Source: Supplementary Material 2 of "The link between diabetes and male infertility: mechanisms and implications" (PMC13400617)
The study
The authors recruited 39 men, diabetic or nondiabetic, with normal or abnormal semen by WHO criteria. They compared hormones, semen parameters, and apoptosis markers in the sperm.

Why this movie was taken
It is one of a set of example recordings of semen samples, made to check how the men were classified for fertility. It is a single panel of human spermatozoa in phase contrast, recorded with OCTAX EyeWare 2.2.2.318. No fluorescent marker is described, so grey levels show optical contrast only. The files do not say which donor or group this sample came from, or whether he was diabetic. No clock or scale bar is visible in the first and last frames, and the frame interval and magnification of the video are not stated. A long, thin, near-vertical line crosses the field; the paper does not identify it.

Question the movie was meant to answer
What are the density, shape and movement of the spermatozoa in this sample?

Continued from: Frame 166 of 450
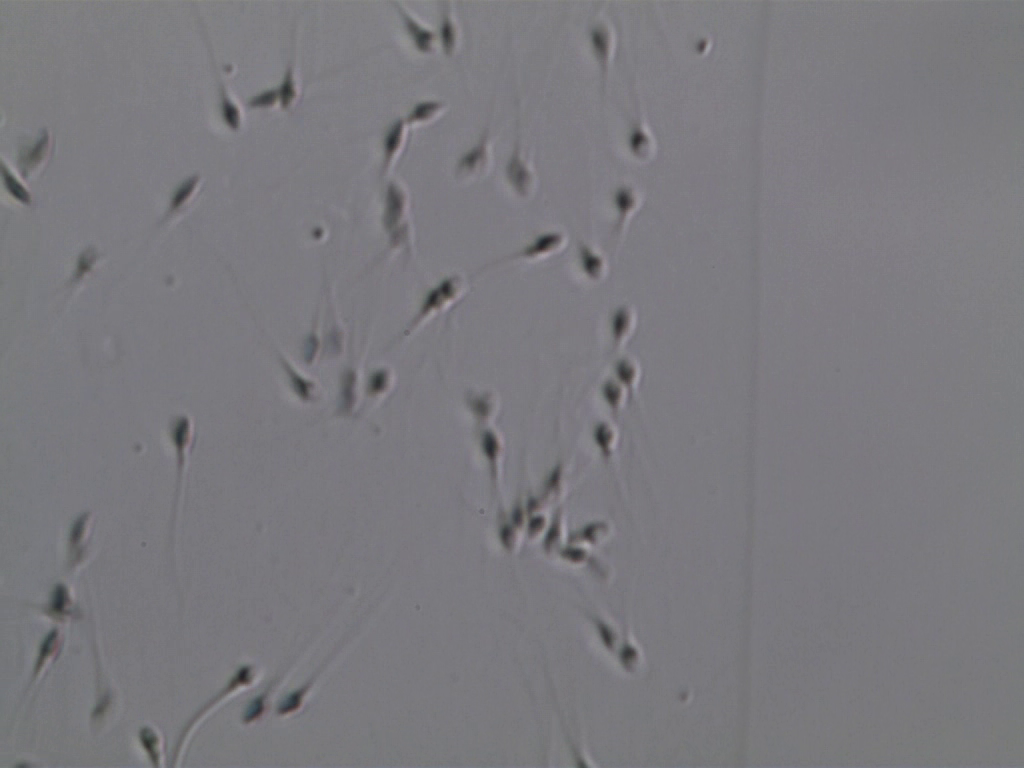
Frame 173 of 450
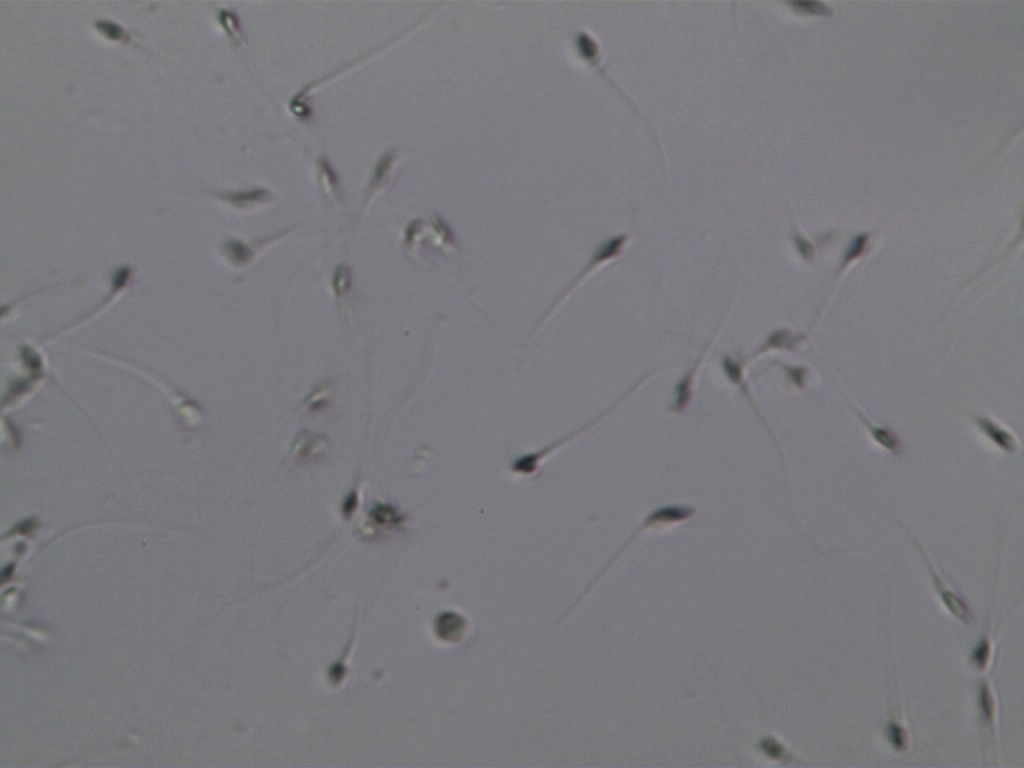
Away from the margin, the spermatozoa form a looser, mixed population without a shared stream. The sample has been slid toward the interior, where about thirty-five to forty heads point in many directions and no dense file forms. This supports the idea that the edge itself gathers and aligns swimmers, although the sharp spread of head focus suggests that cells here also have more depth to move in.

Measured against the round body, the sample drifts only slightly in the last step, so swimming can be compared. Several cells advance roughly half to over one head length, yet one straight-tailed central cell and a pale-headed cell with a long curved tail gain nothing on the debris. They may be slow, stuck or immotile, and one step is too short to decide. Another cell swings its head to a new heading with little advance. A nearly stationary cell is sharply bent where tail meets head, possibly a neck defect.

The round body is only about a head length wide, favouring residual cytoplasm or debris over a leukocyte.

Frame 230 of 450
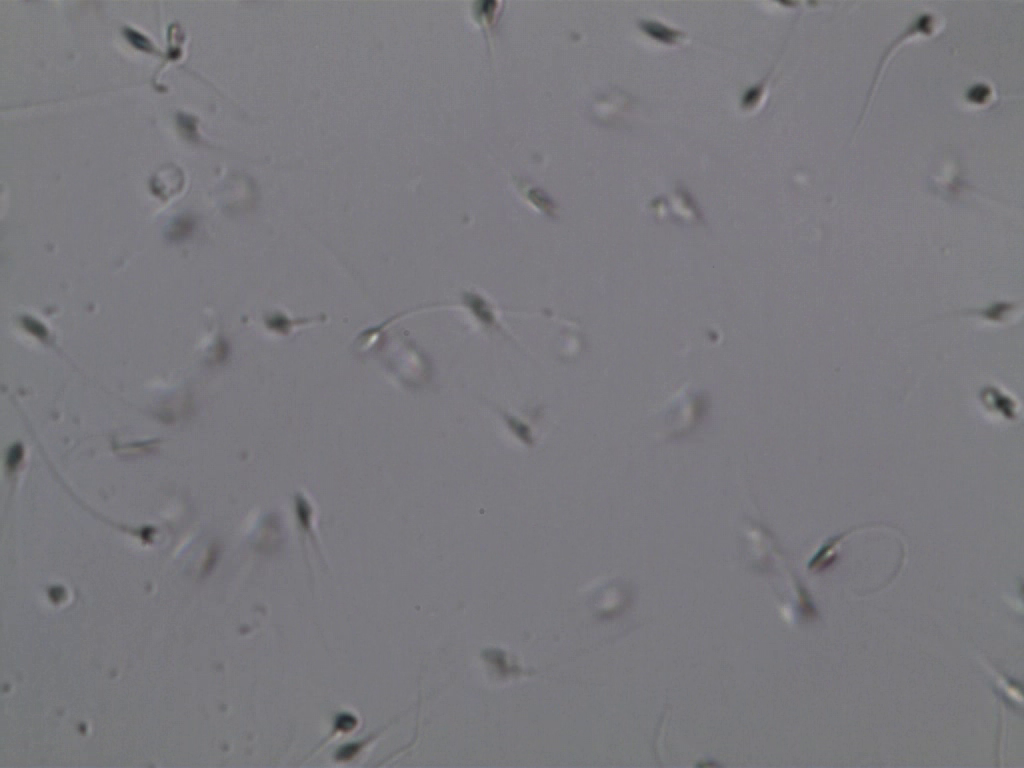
Away from the boundary, the spermatozoa spread through a deeper layer without a shared stream, and swimmers mix with cells that make no headway. With the sample nearly still early on, a cell with its head hooked back on its tail and two pale-headed cells beside debris hold position, one with an unchanged wavy tail, while neighbours rearrange; they are probably immotile or stuck. Others are slow rather than dead. The straight-tailed central cell creeps forward about a head length as its flagellum changes shape, and the pale-headed cell with the long curved tail also gains ground. The sharply bent-necked cell probably advances slowly too, so a bent neck need not abolish propulsion.

After the sample is moved to a new stretch, two upright heads stay put while a neighbouring cell leaves and another arrives, and two cells probably advance together by several head lengths. One pale ring with a granular interior, about one and a half head lengths across, also stays put; it is probably a round cell rather than a sperm head.

The sample then moves again. Here one flagellum curls into a near-complete loop and another looks short and knobbed, possible tail defects, though a single instant could also catch a strong bend or a tilted tail. Other blurred, ring-like bodies are probably out-of-focus heads, so in-focus counts underestimate density.

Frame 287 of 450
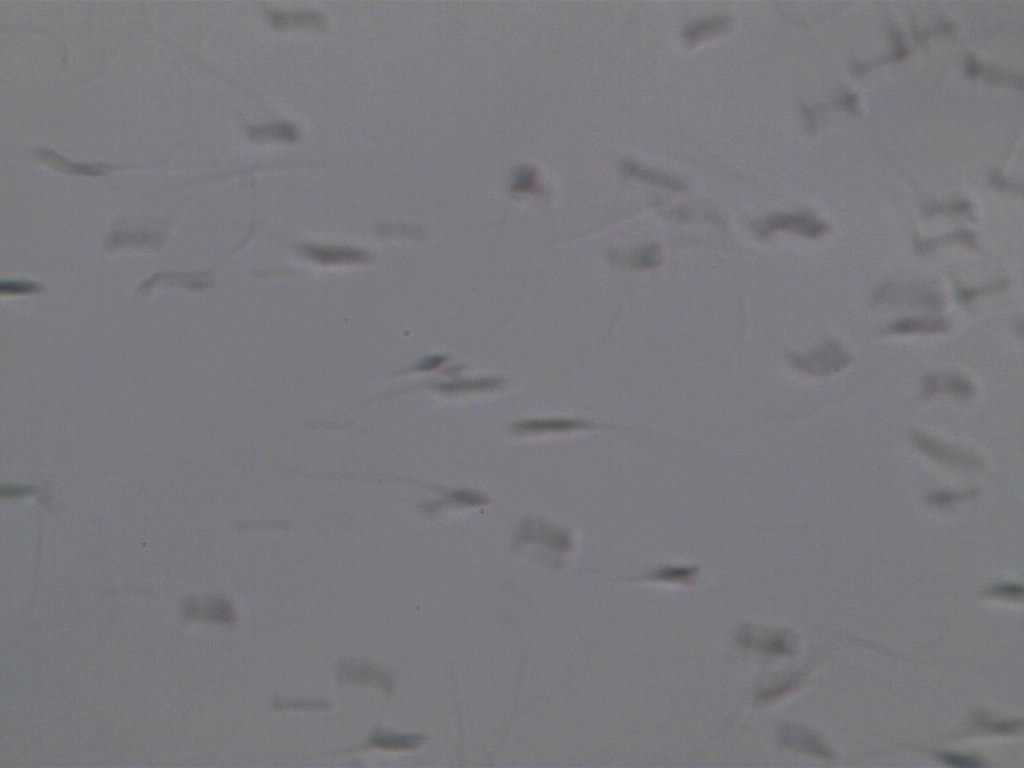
Immotile sperm and vigorous swimmers share this region, and a spell with the sample nearly still separates them. The loop-tailed cell stays put and its tail remains strongly curled while its head changes aspect, probably by rolling. That rules out a momentary strong bend and suggests a coiled-tail defect or a stuck cell with a weak beat. An arch-tailed cell near the centre and two others with long curved tails also hold position, so they are probably dead or stuck, while neighbours rearrange widely around them.

Most blurred, ring-like bodies change places too, which favours swimming sperm heads at other depths over round cells. The short, knobbed-tail cell leaves its spot, so its tail may only have been tilted.

The sample is then moved on three times with pauses between. In the last pause, several cells with arched or curved tails again hold their places and shapes while others swim among them, so stalled sperm are not confined to one view. The current heads are smeared by the third move, so shape and swimming cannot be judged, though about forty cells remain visible and they are denser along one side, showing that local counts are still uneven.

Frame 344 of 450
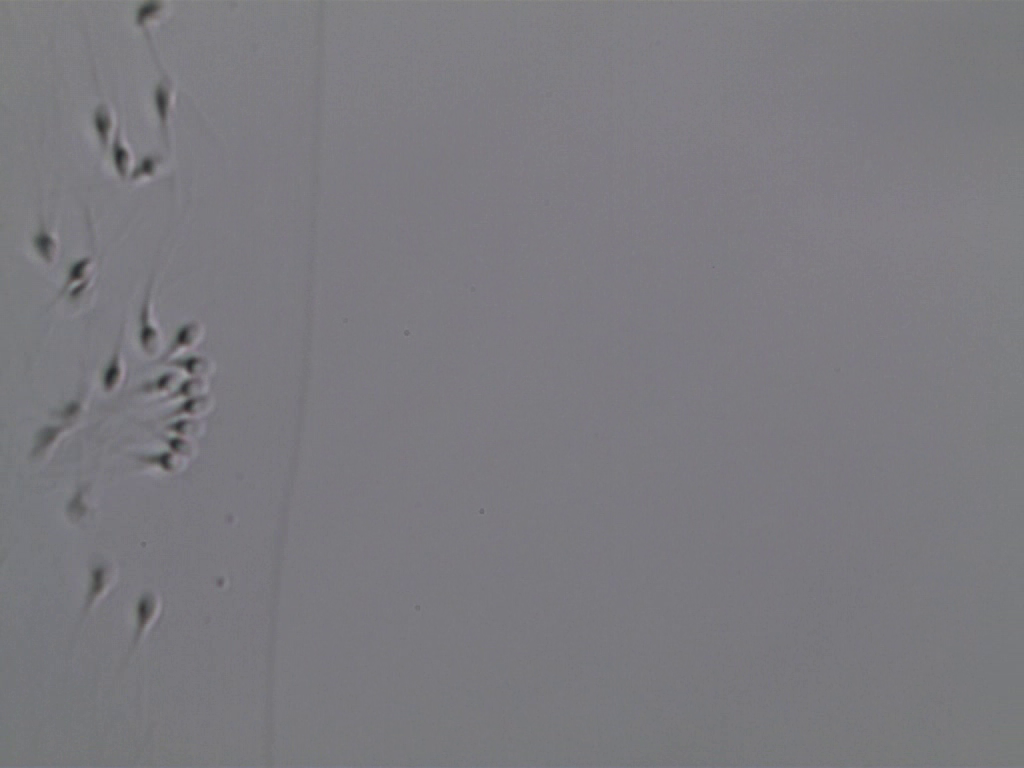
The spermatozoa again stop short of the line when the view returns to the margin, so the barrier holds after the excursion through the interior. The outermost heads stay a few head lengths inside it, with debris specks in the bare strip, which supports an unseen fluid edge or thinning film as the real limit.

Crowds here are assembled and taken apart by swimming. While the debris stays nearly still, loose groups behind the files along the margin converge into a crowd of roughly twenty to twenty-five heads stretching in from the interior, and within about ten frames it breaks into smaller clumps and files. Such rapid turnover fits passing traffic better than firm agglutination. The sample is then moved on to compact groups of five or six, whose histories cannot be traced from that crowd.

The current arrangement is new. About eight heads stand in an arc, most side by side and facing the line, with tails converging behind them. They are probably swimmers pushing against the barrier, kept parallel by contact and shared flow. Head-to-head or tail adhesion could also produce this fan, and one instant cannot show whether they are beating or stuck.

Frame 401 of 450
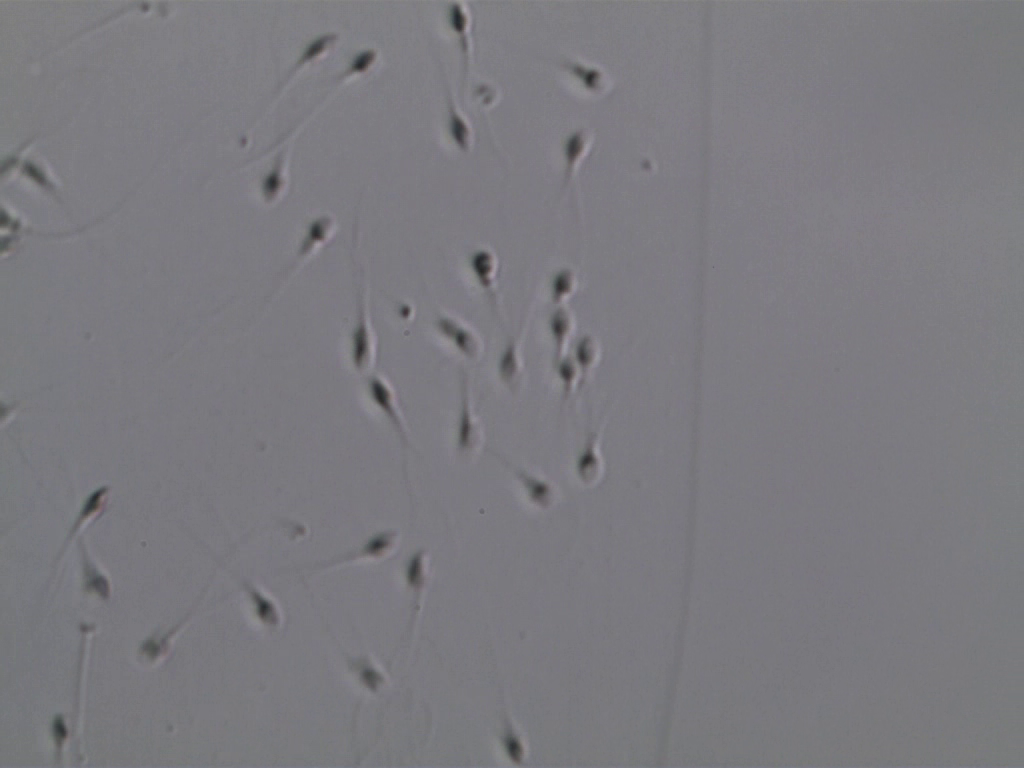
The barrier holds these spermatozoa without locking them in place. While the debris stays still, the fan of heads facing the line loses its even arc and splits into two loose subgroups without moving outward. That weakens the idea of a rigid clump and favours live swimmers jostling at the limit, though tail adhesion remains possible.

On a later stretch, with debris again nearly still, a crowd of ten or more cells travels along the margin with tails trailing. It draws out into a longer file and keeps several head lengths from the line. Edge-following probably turns outward pushing into travel alongside the barrier.

In the interior, a cell with a thick, hook-ended tail and two neighbours beside debris hold position and shape while others come and go, so they are probably dead or stuck.

The sample then moves to a looser field of about thirty cells, with only a small file near the still-uncrossed line. One instant cannot show whether its cells are swimming.

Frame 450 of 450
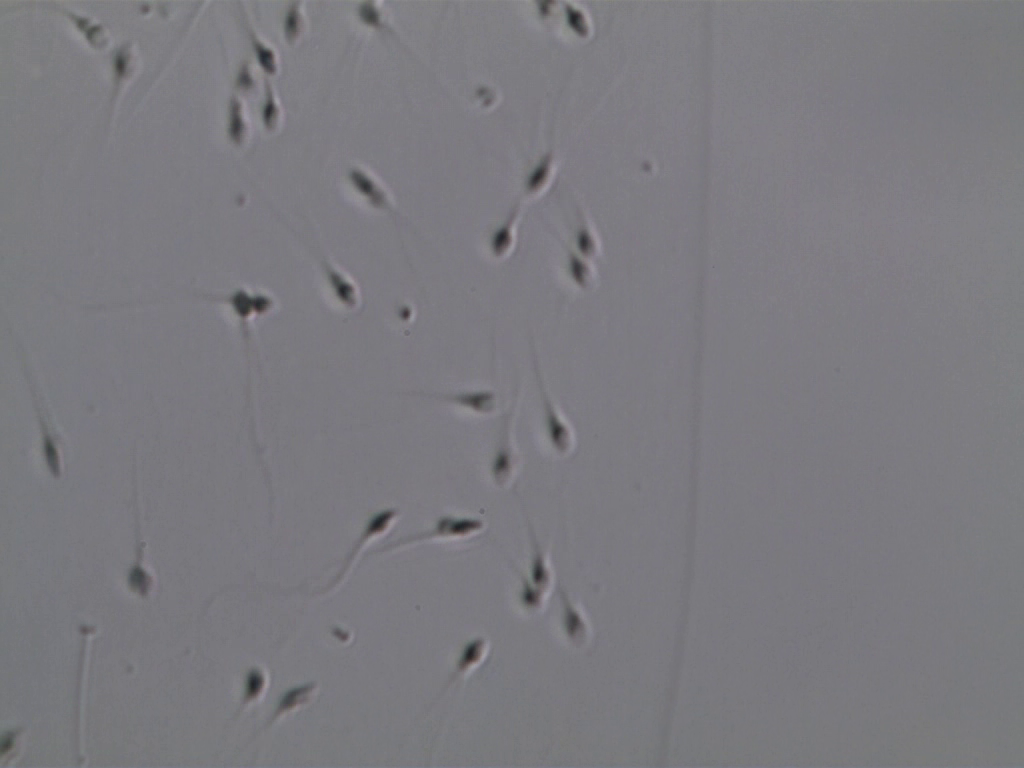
Most of the spermatozoa in this field are swimming, which settles the question left open by the single instant before. The round bodies and nearby debris hold still, yet most heads change place within a few frames and the count stays near thirty, so cells leave about as fast as others arrive. Their flagella clearly have ATP to spend. A few cells stall: one head beside the margin keeps its place for nearly twenty frames while its tail swings, another takes up a similar station near it, and a third, facing the line, gains less than a head length late on. They may be briefly stuck to the surface or pushing against the limit.

Along the margin, groups keep forming and dissolving. A knot of five or six heads tightens, probably moves along the margin with tails trailing, then spreads out. Shared guidance and brief crowding explain this better than firm agglutination. In the interior, two heads now touch with tails at right angles, either crossing or stuck.

One straight, tail-like filament with a tiny tip stays fixed throughout, so it is either an immotile tail or a fibre. Two loose specks shift irregularly, perhaps stirred by passing sperm. No cell crosses the line. Progressive movement is evident here, but speed and sample-wide density remain unmeasured, and nothing seen identifies diabetic status.

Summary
Each spermatozoon is a self-propelled cell: its flagellum spends ATP to bend and drives the head forward. Frames 1–21 show live swimmers moving in opposing directions, mostly passing one another, while an initial head cluster disperses. From about frame 25 the operator repeatedly moves the sample, so swimming can be judged only when debris holds still.

Along the margin, cells gather and travel both ways but never cross the line, probably because an unseen fluid edge stops and guides them. At frames 163–166, opposing files meet in a knot that mostly passes its cells through, though a few heads stall; at 302–312 a larger crowd forms and breaks up over a still interval. Interior views (frames 173–287) show scattered headings, greater depth, and swimmers mixed with slow and apparently immotile cells. Back at the margin, a fan of heads at frame 344 loosens by 358. By frame 450, most cells in view have changed place, with a few stalled for many frames. Motility thus persists throughout, but unevenly between cells and places.

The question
The movie answers partly. Movement is clearest: many cells progress (frames 1–21, 160–166, 401–450), while others bend without advancing or hold position (163, 173–287). Over twelve still frames, roughly 3–12% of the dark bodies keep their place in the margin windows with little crowding, against about 15–20% in the interior, debris included. That suggests that motile cells collect at the margin, but it is not a clinical motile percentage: frame interval and scale are missing and the fields were not sampled evenly. Density is only local: about thirty to fifty heads in most full views, crowded at the margin (103, 163), with out-of-focus cells missed in the interior (230). Most sharply focused heads look oval, and possible defects include a coiled tail (230, 287) and pinhead or headless forms, but unstained, tilted cells cannot be graded by WHO criteria. Fertility class and diabetic status remain unknown.

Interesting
First, tails with a tiny tip advance tip-first. One covers about five head lengths by frame 17, then stalls; a different one covers about four between frames 112 and 145, with its bends changing. They could be pinhead or acephalic sperm whose flagella still work: headless tails that keep progressive motility are known, and a droplet at the tail tip can be mistaken for a pinhead [PMC7035536]. Confidence is high that the second swims and low on identity. DNA staining with tracking, then electron microscopy, would test this.

Second, swimmers gather and file along a limit several head lengths inside the line (46–103, 296–450). The film edge may guide them, as human sperm follow the corners of microchannels and less motile cells are displaced from them at high concentration [PMC7299960]; confidence is high for the gathering, moderate for guidance. Tracking live and immobilised sperm in chambers of known depth and wall shape would separate guidance from flow or drying.

Third, crowds form where opposing streams meet and mostly dissolve (163–166, 302–312), while a few heads stall. Traffic blocking probably dominates, as opposing sperm scatter by contact in microchannels [PMC7299960], with weak adhesion possible; confidence is moderate. Dilution should relieve blocking, and antisperm-antibody (immunobead) tests would check for one cause of adhesion.

